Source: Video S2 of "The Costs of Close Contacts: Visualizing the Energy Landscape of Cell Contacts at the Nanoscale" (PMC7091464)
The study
The authors let Jurkat T cells expressing rat CD48 (without its cytoplasmic region) settle on a glass-supported lipid bilayer carrying CD48-binding "spacer" proteins of different lengths, which set the cell-bilayer gap. They track single quantum dots (QDots) of known size, attached to bilayer lipids, as probes.

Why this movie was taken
It is an example recording for the long spacer rCD2rCD45 (predicted gap 34.4 nm) with the larger probe, QDot 605 (hydrodynamic diameter 21.2 nm). One cell is held by the spacer. Left: spacer labelled with Alexa Fluor 647, an average over 500 frames, so a still image; the authors outline the contact from this fluorescence. Middle: raw time-lapse of the QDots. Right: the QDots with tracks from TrackMate, coloured by mean track speed (colour scale not given). TIRF imaging, 30 ms per frame; the printed clock runs from 0 to 14970 ms. Scale bar 10 µm.

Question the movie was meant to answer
How do single bilayer-bound QDots move and distribute in the open bilayer, at the edge of the cell contact and beneath the cell?

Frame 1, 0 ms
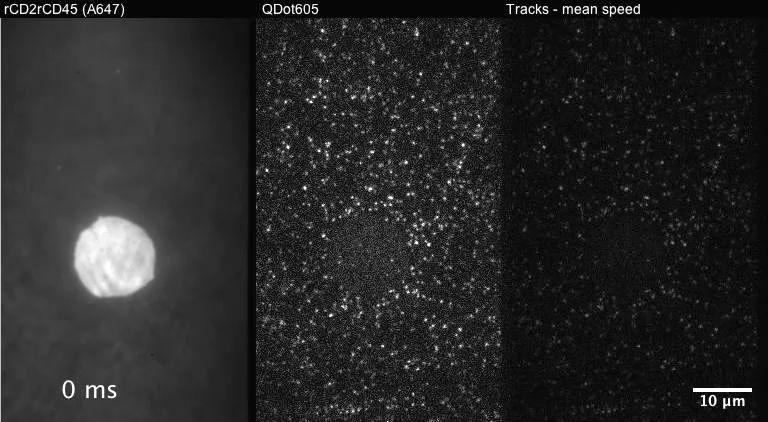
The Jurkat cell is held on a fluid lipid bilayer by CD48 in its membrane binding the long spacer rCD2rCD45. Spacers diffuse in the bilayer and are trapped where they bind, so they accumulate beneath the cell and should hold the two membranes about 34 nm apart. This mimics the close contacts where T cells read ligands, in which large surface molecules such as CD45 can be excluded by size. Because this CD48 lacks its cytoplasmic region, the experiment mainly tests physical access: can a 21 nm lipid-anchored QDot enter a gap that is nominally wider than itself?

The contact is already established, with spacer concentrated in a roughly round patch about 14 µm across; as a 500-frame average, that image gives the contact's overall position, not its state at this instant. Its mottling suggests uneven spacer density or membrane spacing. QDots are scattered across the open bilayer but sparse beneath the cell, where two spots stand out, one about 1 µm and one about 3 µm inside the rim. Others lie along the margin, more on one flank. Gap height alone would not predict this depletion. Crowding by dense spacers and the glycocalyx, whose CD43 and CD45 are estimated at 22–45 nm tall (PMC6170634), or a gap locally narrower than predicted, could hinder entry; the spreading cell may also have displaced QDots earlier. One frame cannot show whether those at the edge are trapped or passing, and no tracks are drawn yet.

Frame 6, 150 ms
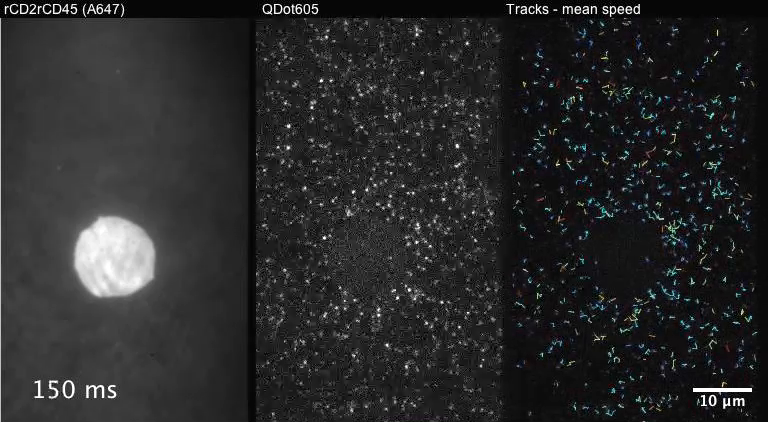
Most QDots are diffusing in a fluid bilayer, while a few at the cell margin are not moving at all. Over 150 ms most tracked QDots trace short, bent paths of about 1 µm or less, a few longer, with no shared direction. This fits thermal diffusion of lipid-anchored particles, at roughly 0.8–1 µm²/s. Mean speeds vary widely, but with so few steps per track, chance alone could explain much of that spread.

Tracks lie along the contact margin, most on the flank noted earlier, and many there move like those in the open bilayer. Among them, bright QDots on the upper favoured flank and the lower rim hold their positions across these frames, when a free one would typically have moved about 0.8 µm. Some QDots in the open bilayer are fixed too, so the cell need not be the cause. The growing number of tracks reflects accumulating drawn paths, not QDots arriving.

The two QDots beneath the cell also stay close to where they were, so they move more slowly than those outside. At the mobility of the open bilayer, this interval tests entry only at the rim; the barrier's cause remains open.

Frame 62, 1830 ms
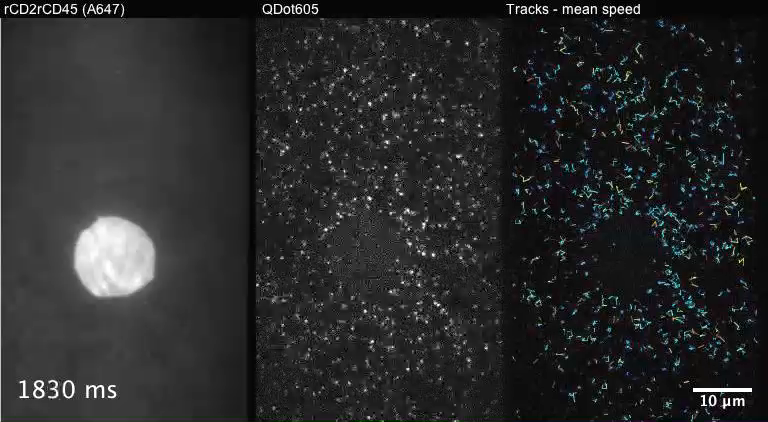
QDots are still largely kept out of the contact while they keep diffusing around it. At roughly 1 µm²/s, 1.7 s allows about 2–3 µm of movement, so free entry should have begun filling the cleared zone from its rim. Instead its outline holds, which points to an ongoing barrier and weakens the idea that the emptiness is just left over from cell spreading.

The barrier excludes most QDots but not all. The two QDots seen at the start remain beneath the cell and can be followed throughout. One, just inside the flank opposite the favoured one, barely moves; the other, on the favoured side, drifts more than 1 µm toward the rim. A fainter spot also wanders inside the upper half of the contact from about 0.5 s. Such continuity is not expected of false detections. These QDots probably sit in the gap, slowed by dense spacers and glycocalyx, though attachment to the cell's membrane is possible.

At the margin, mobile QDots share the rim with several that have not moved since the start, on the upper favoured flank and along the lower rim. The edge therefore holds some particles firmly while others pass.

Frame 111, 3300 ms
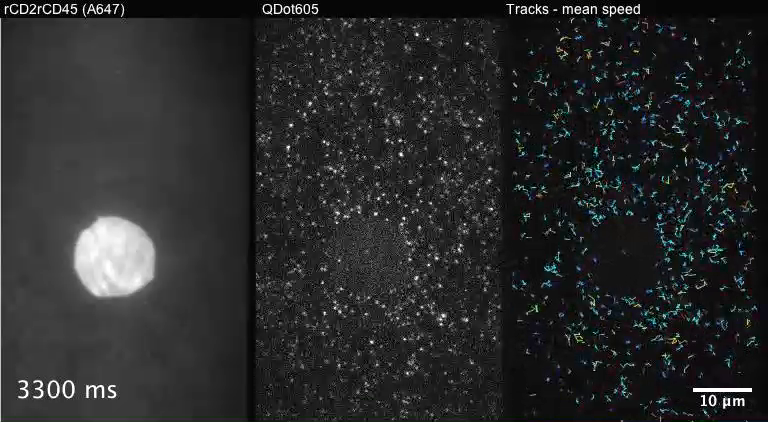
The cell contact is still keeping most QDots out, and the test is now stricter. At about 1 µm²/s, 3.3 s of free diffusion spans about 3.5 µm, roughly half the contact's radius, yet the zone beneath the cell stays nearly empty up to its rim. This strengthens the case for a continuing barrier, though not for any one cause.

The same two slow QDots persist beneath the cell. The one on the favoured side has continued outward to within about 1 µm of the rim, while the one near the opposite flank still hovers within a few tenths of a micrometre of its place. Motion under the cell is therefore possible but clearly hindered. Faint spots near the centre are less certain, because the grainy haze there, probably cell autofluorescence, could produce false detections.

Along the margin, crowding by mobile QDots waxes and wanes and gathers beside several parts of the rim, as expected for particles turned back at an edge. Under that traffic the bright QDots on the upper favoured flank and lower rim still sit at the same points, so the edge has firm holding sites as well.

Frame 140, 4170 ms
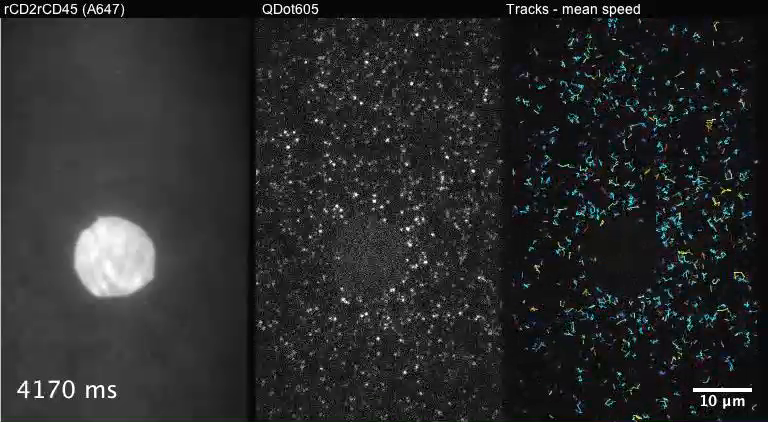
A QDot beneath the cell reaches the edge of the contact, showing that the boundary can be approached from within. The QDot that had been drifting outward on the favoured side arrives at the rim by about 4.1 s, after covering roughly 3 µm from the start of the recording. Its spread corresponds to about 0.15–0.25 µm²/s, several times slower than in the open bilayer, which fits a particle hindered by spacers and glycocalyx.

Elsewhere the distribution looks close to a steady state. Over another 0.87 s no front of QDots advances beneath the cell, although free ones could move nearly 2 µm. The exclusion therefore probably reflects how unfavourable the crowded gap is for a QDot, not just slow filling. The slow QDot near the opposite flank is still present, so a small resident population exists.

Mobile QDots keep exchanging along the favoured flank while the crowding persists. The fixed QDots at the rim do not take part in that exchange, so passing and captured particles coexist there.

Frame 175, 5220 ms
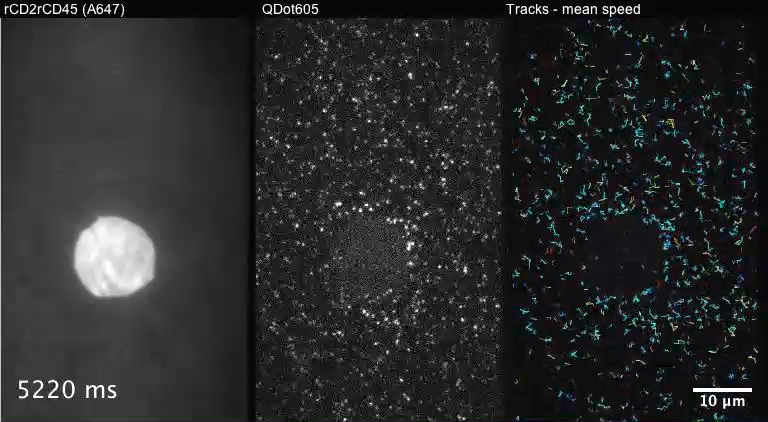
The QDots that crowd the favoured flank reach a high point while the contact goes on excluding most others. By 4.5–5.2 s the density of moving QDots just outside that flank is about twice its starting value, and by the end bright QDots line it and part of an adjoining edge. The QDot that reached the rim from beneath the cell merges with this crowd after about 4.3 s and is no longer seen inside, so it has probably left the contact. Its slow neighbour near the opposite flank stays beneath the cell.

Tracks beside the favoured flank repeatedly look compact and clustered. At least one bright QDot on the upper part of that flank has not moved since the start, and several along the lower rim are equally still. Firm holding at points on the edge is therefore real, probably by the cell's peripheral membrane or glycocalyx, while the changing row of particles around them consists of visitors. Overlapping particles could also brighten spots, and reflection at the barrier could shorten paths.

No filling front has appeared: another second allows about 2 µm of free diffusion, yet the margin does not blur inward.

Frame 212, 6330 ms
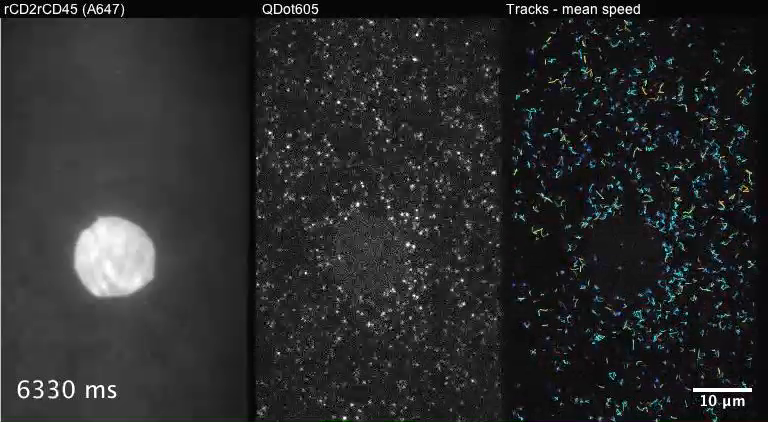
A QDot slips beneath the cell from the upper favoured flank. It lies at the rim until about 5.6 s, separates from the crowd there by 5.8–6.1 s and at 6330 ms sits more than 1 µm inside, visible as a single spot. Once inside it moves much less than its neighbours outside. The boundary is therefore leaky at a low rate, and this entry, with the earlier arrival at the rim from within, suggests slow exchange between contact and open bilayer.

The contact as a whole still excludes QDots. Another 1.1 s allows about 2 µm of free diffusion, yet the nearly empty zone neither shrinks nor blurs inward. The slow QDot near the opposite flank remains in place; the faint marks nearer the centre come and go and are less certain.

The row of bright QDots along one edge breaks up and partly re-forms within a few hundred milliseconds, as expected if most are visitors. Those that recur at the same stretch of the favoured flank include a QDot that is simply held there. Tracks are also denser in the open bilayer beyond this flank than on the opposite side, so uneven QDot density or illumination probably explains part of the asymmetry.

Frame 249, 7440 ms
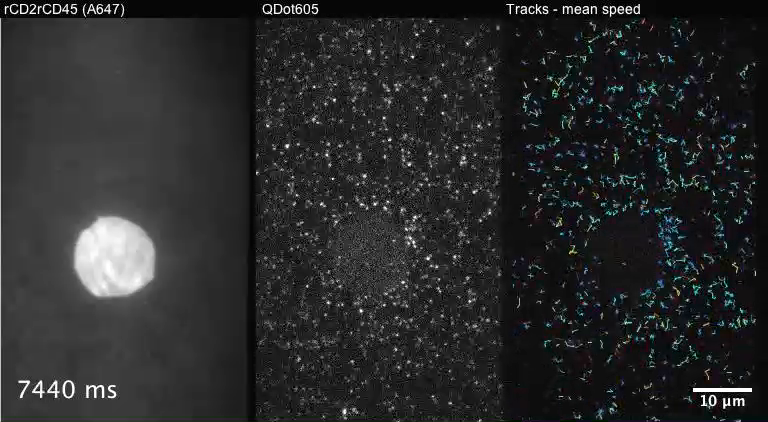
The contact still excludes most QDots, and its favoured flank is a site where some are held. By 7440 ms, tracks pack tightly against the upper part of that flank, with bright QDots beside them, while the bilayer just outside is fairly sparse. Uneven density alone therefore fits this moment poorly. One bright QDot in this group has stayed at the same point since the start; the rest come and go around it. The packed tracks are compact and share a similar mean speed, probably on the slow side, although the scale is not given. Contacts with glycocalyx or membrane overhanging the rim may hold or delay QDots here; mutual crowding could also shorten paths.

Elsewhere, rows of tracks form along the opposite upper rim and then thin out, as expected for mobile particles meeting a boundary and leaving.

Beneath the cell, the QDot that entered from the favoured flank has worked nearly 2 µm in from the rim, and the slow one near the opposite flank persists. Free diffusion over 7.4 s would have carried many QDots that far, so filling is not merely slow: few get in, and those that do move sluggishly.

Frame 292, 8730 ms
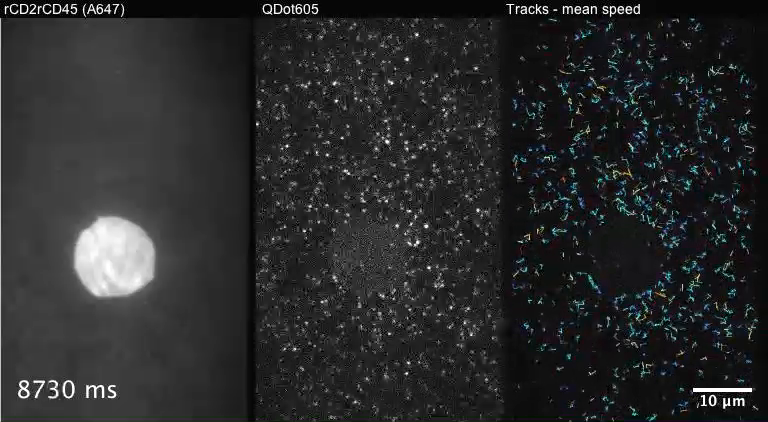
The upper part of the favoured flank keeps gathering and losing QDots around one that is held there, while the contact goes on excluding most of them. The compact tracks packed there persist for about 0.2 s, loosen by 7860 ms, gather again by 8100–8310 ms, and are much looser at 8730 ms, although a few bright QDots still sit beside the rim. The bright QDot at this site does not leave when the group loosens, so firm holding of one particle and brief visits by others occur together. A lasting local feature, perhaps overhanging membrane or glycocalyx, would explain why the same stretch recurs.

By 8730 ms, tracks also lie along the opposite lower rim, as expected if QDots there can move beside the boundary but rarely across it.

My earlier distances were displacements in any direction; the inward component over 8.7 s of free diffusion is nearer 4 µm. That should have populated the outer contact, yet only a few QDots are beneath the cell. The one that entered from the favoured flank is now about 2.5 µm inside the rim and moving slowly, and the one near the opposite flank remains about 1–2 µm inside.

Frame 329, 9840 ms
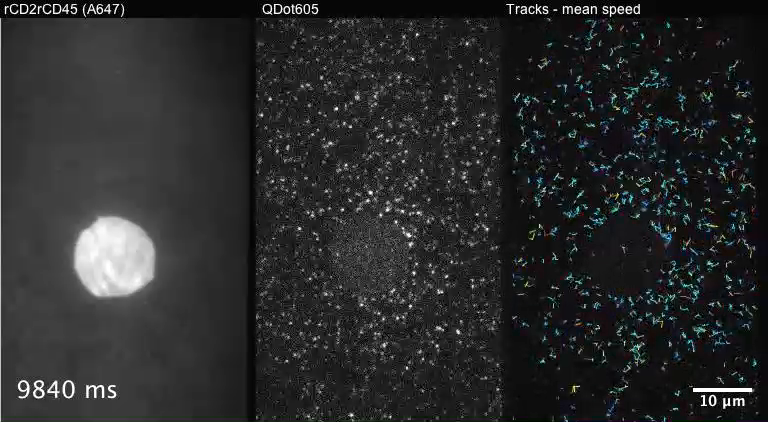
The holding site on the upper favoured flank refills and stays occupied longer than in earlier episodes, while the rest of the contact goes on excluding most QDots. Compact tracks gather there by 9090 ms, pack most tightly around 9480 ms and still form a small knot at 9840 ms, with bright QDots alongside. This occupancy of roughly 0.7 s, with mean speeds that look similar and probably low, fits a lasting local feature that slows QDots, such as overhanging membrane or glycocalyx. The cluster changes shape throughout, so visitors probably exchange around the one QDot that stays fixed at this site. By contrast, the tracks along the opposite lower rim thin out.

Beneath the cell, the QDot that entered from the favoured flank is still present, about 2.5 µm inside the rim, and shifts by only about 1 µm over this interval; TrackMate draws it in some frames and not in others, so gaps in its track do not mean it has gone. A fainter spot moves slowly nearer the lower favoured flank. The QDot near the opposite flank persists as well. Entry is thus rare, but a QDot that gets in can stay for seconds.

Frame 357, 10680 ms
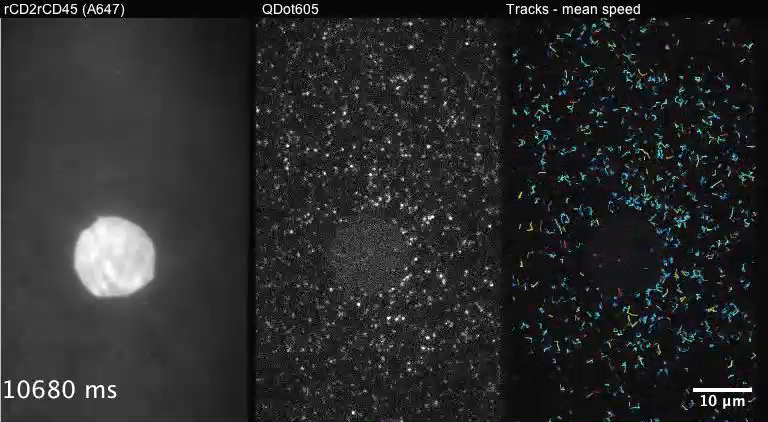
The knot of QDots on the upper favoured flank disperses within about 150 ms, and over the next half second slowed particles reappear along a longer stretch of rim. By 10410 ms compact tracks with similar, probably low, mean speeds lie further down the flank, and by 10680 ms they run in a loose band from the top of the contact round to its lower flank. The cell's edge therefore has several holding points, not one: a QDot remains fixed at the upper site after the knot disperses, and five more sit still along the lower part of the rim, as they have from the start. Membrane or glycocalyx overhanging the rim may hold these, while the mobile ones collide with the barrier and leave. The open bilayer beside the opposite flank is sparser in tracks at 10680 ms, so uneven QDot supply or illumination may again contribute to the asymmetry.

Beneath the cell, the two slow QDots near the opposite flank and on the favoured side remain close to their places, and fainter marks appear nearer the centre. Mobile particles at the edge rearrange within tenths of a second, while those under the cell hardly move.

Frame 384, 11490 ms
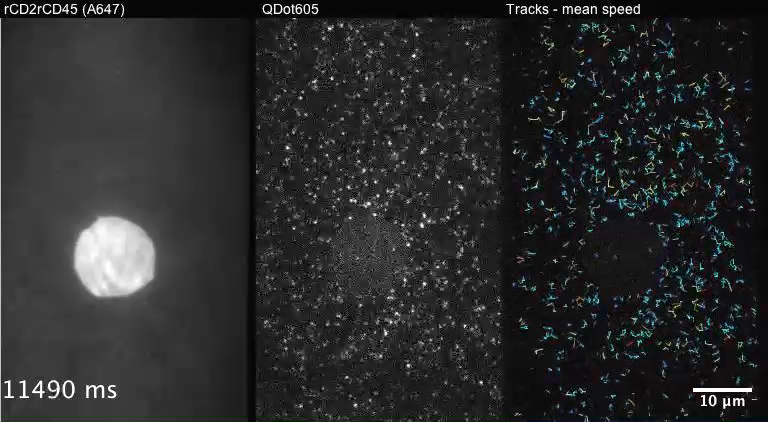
The contact continues to exclude most QDots while the crowding at its edge shifts. The loose band along the favoured flank breaks into patches by 10800 ms, with compact tracks remaining beside its lower part, where fixed QDots sit. From about 11100 ms tracks also gather along the upper rim, and by 11490 ms the bilayer just above it is densely tracked, including longer, probably faster paths. QDots there look mobile, so turning back at the boundary suffices to explain them.

Beside the opposite flank, tracks stay sparse throughout, although dim QDots are visible there. Weaker illumination and missed detections probably explain part of the asymmetry, making a cell-specific difference between flanks less secure.

Beneath the cell, the two clearest QDots are still those about 1–2 µm inside the opposite flank and just over 2 µm inside the favoured one. Both are trackable throughout the interval and shift by no more than a few tenths of a micrometre, so they are residents of the contact, not momentary flickers. Fainter marks nearer the centre sit in the brightest haze, where autofluorescence is harder to rule out.

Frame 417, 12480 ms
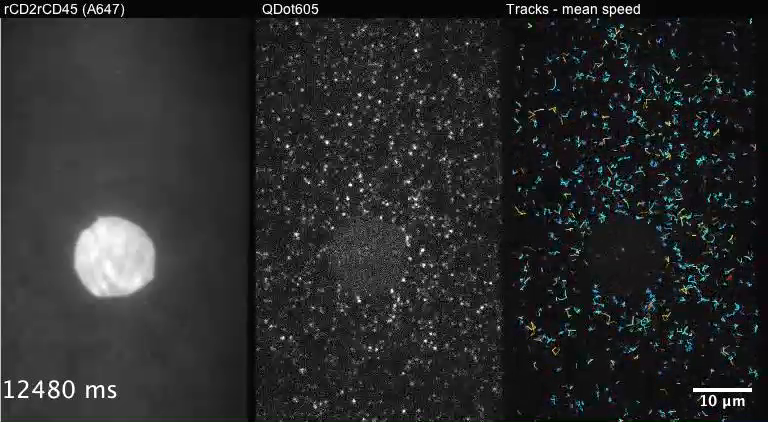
The QDot that entered the contact about six seconds ago remains beneath the cell, just over 2 µm inside the favoured flank. Its compact, probably very slow track is drawn at nearly the same spot at 11640 and 11820 ms; the drawn track has gone by 12000 ms, but the QDot itself is still there and by 12480 ms has shifted only about 0.5 µm. A free QDot would typically have moved nearly 2 µm in that time. Its confinement fits hindrance by spacers and glycocalyx, or attachment to the cell's membrane. The QDot near the opposite flank also persists. The contact as a whole stays nearly empty.

Compact tracks gather at the lower rim on the side away from the favoured flank, around 11820 ms and again by 12300–12480 ms. They lie at a point where a QDot has been fixed since the start, so they mix a held particle with visitors. By 12480 ms others line the upper favoured flank. Holding and repeated turning back therefore occur at several stretches of the cell's edge, and my earlier emphasis on one flank was too strong.

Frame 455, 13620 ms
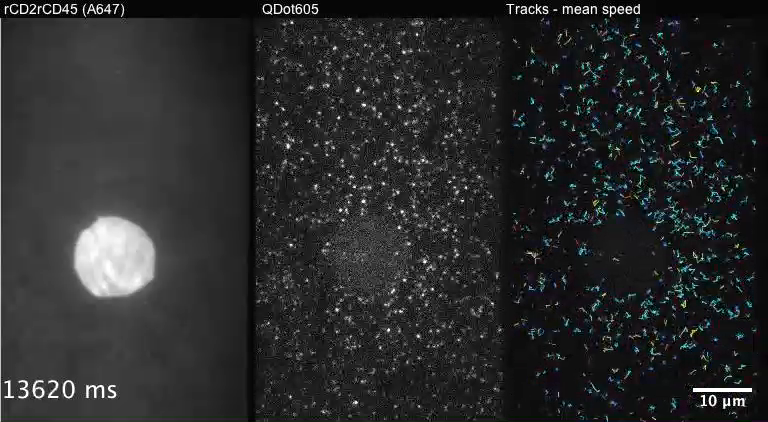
A second QDot crosses into the contact, this time at the lower rim on the side away from the favoured flank. It leaves a small cluster at that stretch of edge at about 13.3–13.4 s and by 13620 ms lies more than 1 µm inside. Most QDots meeting the boundary do not do this, so the contact remains strongly but not completely exclusive.

Two groups of compact tracks at the lower rim, one on each side of its midpoint, persist in changing form from 12480 to about 13230 ms, with several bright QDots just below the cell at 13230 ms. Both groups surround QDots that have stayed fixed since the start. A lasting local feature, perhaps overhanging membrane or glycocalyx, probably holds these while others visit. The groups then loosen, while tracks gather along the lower favoured flank by 13440 ms.

By 13620 ms a small compact knot also sits just outside the opposite, usually sparse flank, so QDots can cluster and be detected there too.

Further inside, the two long-resident QDots remain near the opposite and favoured flanks. The faint marks near the centre are harder to separate from haze.

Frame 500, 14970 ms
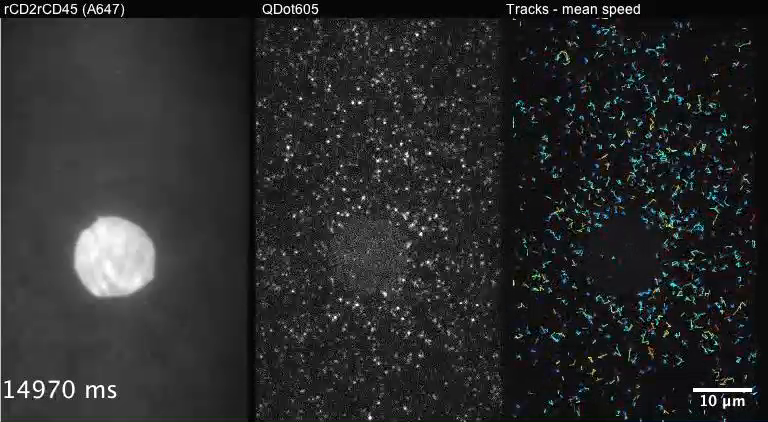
The newly entered QDot settles beneath the cell, and the contact excludes most others to the end. It advances to about 2 µm inside the rim by 13.8 s and then stays within a few tenths of a micrometre of that place for the last second. With the earlier entrant and the slow QDot near the opposite flank, at least three QDots are under the cell late in the recording.

At the rim, one QDot that had been fixed at the lower edge is lost from its site at about 13.8–14.2 s, by release or blinking, while the other five fixed ones remain to the end. Mobile groups keep forming and dissolving. The knot outside the usually sparse flank has gone by 13860 ms, compact tracks appear at the lower rim around 14520 ms and at the upper rim on that sparse side by 14760 ms, and by 14970 ms bright QDots again sit beside the upper favoured flank. Moving QDots are no longer densest on the favoured flank, so its earlier lead was temporary, unlike the fixed points.

Free diffusion over 15 s would allow over 5 µm of inward spread, yet no population fills the contact. Dense spacers and glycocalyx probably reduce the usable part of the nominal 34 nm gap, but a locally narrower gap remains possible; this movie cannot separate them.

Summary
A Jurkat T cell is held on a fluid lipid bilayer by CD48 binding rCD2rCD45, which concentrates beneath the cell in a contact about 14 µm wide. From 0 ms, 21 nm QDots are scattered across the open bilayer, where most diffuse at roughly 0.8–1 µm²/s, but are sparse in the contact. The density of detected QDots beneath the cell averages about a tenth of that just outside. At this mobility free entry would have populated the outer contact within seconds, yet the cleared zone holds to 14970 ms, so the contact is a continuing barrier.

The barrier leaks a little. One QDot sits just inside one flank for the whole recording. Another drifts outward and reaches the rim at about 4.1 s. Others enter from the rim at about 5.6–6.1 s and 13.3–13.8 s and stay inside. At the rim, six QDots are fixed from the start, and five remain to the end, while mobile ones gather and disperse around them.

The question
The movie answers most of it for this cell. In the open bilayer QDots are widespread and mobile, with some fixed ones. At the contact edge the moving QDots are only slightly slower, about 0.6 µm²/s, and on average no denser than in the bilayer just outside; the favoured flank doubles its density by about 5 s and loses its lead by the end. Fixed QDots, by contrast, are about ten times denser at the rim than in the open bilayer. Beneath the cell the few clear QDots move at roughly 0.04–0.2 µm²/s, several to twenty times slower than outside, for example the resident near the opposite flank throughout and the entrant from 6330 to 14970 ms. These are too few for reliable averages. One cell and one probe cannot show how exclusion depends on size, but in the paper's companion movie with the smaller QDot 525 on the same spacer, density beneath the cell is about half that outside.

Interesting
First, the contact strongly excludes QDots nominally smaller than its predicted gap, and slows those that get in. Dense spacers and a glycocalyx whose CD43 and CD45 are estimated at 22–45 nm tall (PMC6170634) may reduce usable space, or the gap may be narrower than predicted. I am confident of the exclusion and the slowing but not the cause; the slow QDots might also be attached to the cell's membrane. Measuring gap height, varying spacer density, trimming glycocalyx and comparing several QDot sizes in many cells would help separate these.

Second, the cell's edge holds QDots firmly at a few points, one on the upper favoured flank and five along the lower rim, and knots of compact tracks recur around some of them. Overhanging membrane or glycocalyx might be responsible. Confidence is high that they are fixed and moderate that the cell causes it, since fixed QDots also occur in the open bilayer. Imaging the same bilayer before and after the cell lands, with a membrane dye, would test this.

Third, spacer fluorescence is mottled even after averaging 500 frames, suggesting lasting unevenness in spacer density or binding. Confidence is low, since the average hides dynamics and the pattern may be optical. Time-resolved spacer imaging with gap mapping could test it, and show whether the slow QDots beneath the cell occupy spacer-poor areas.

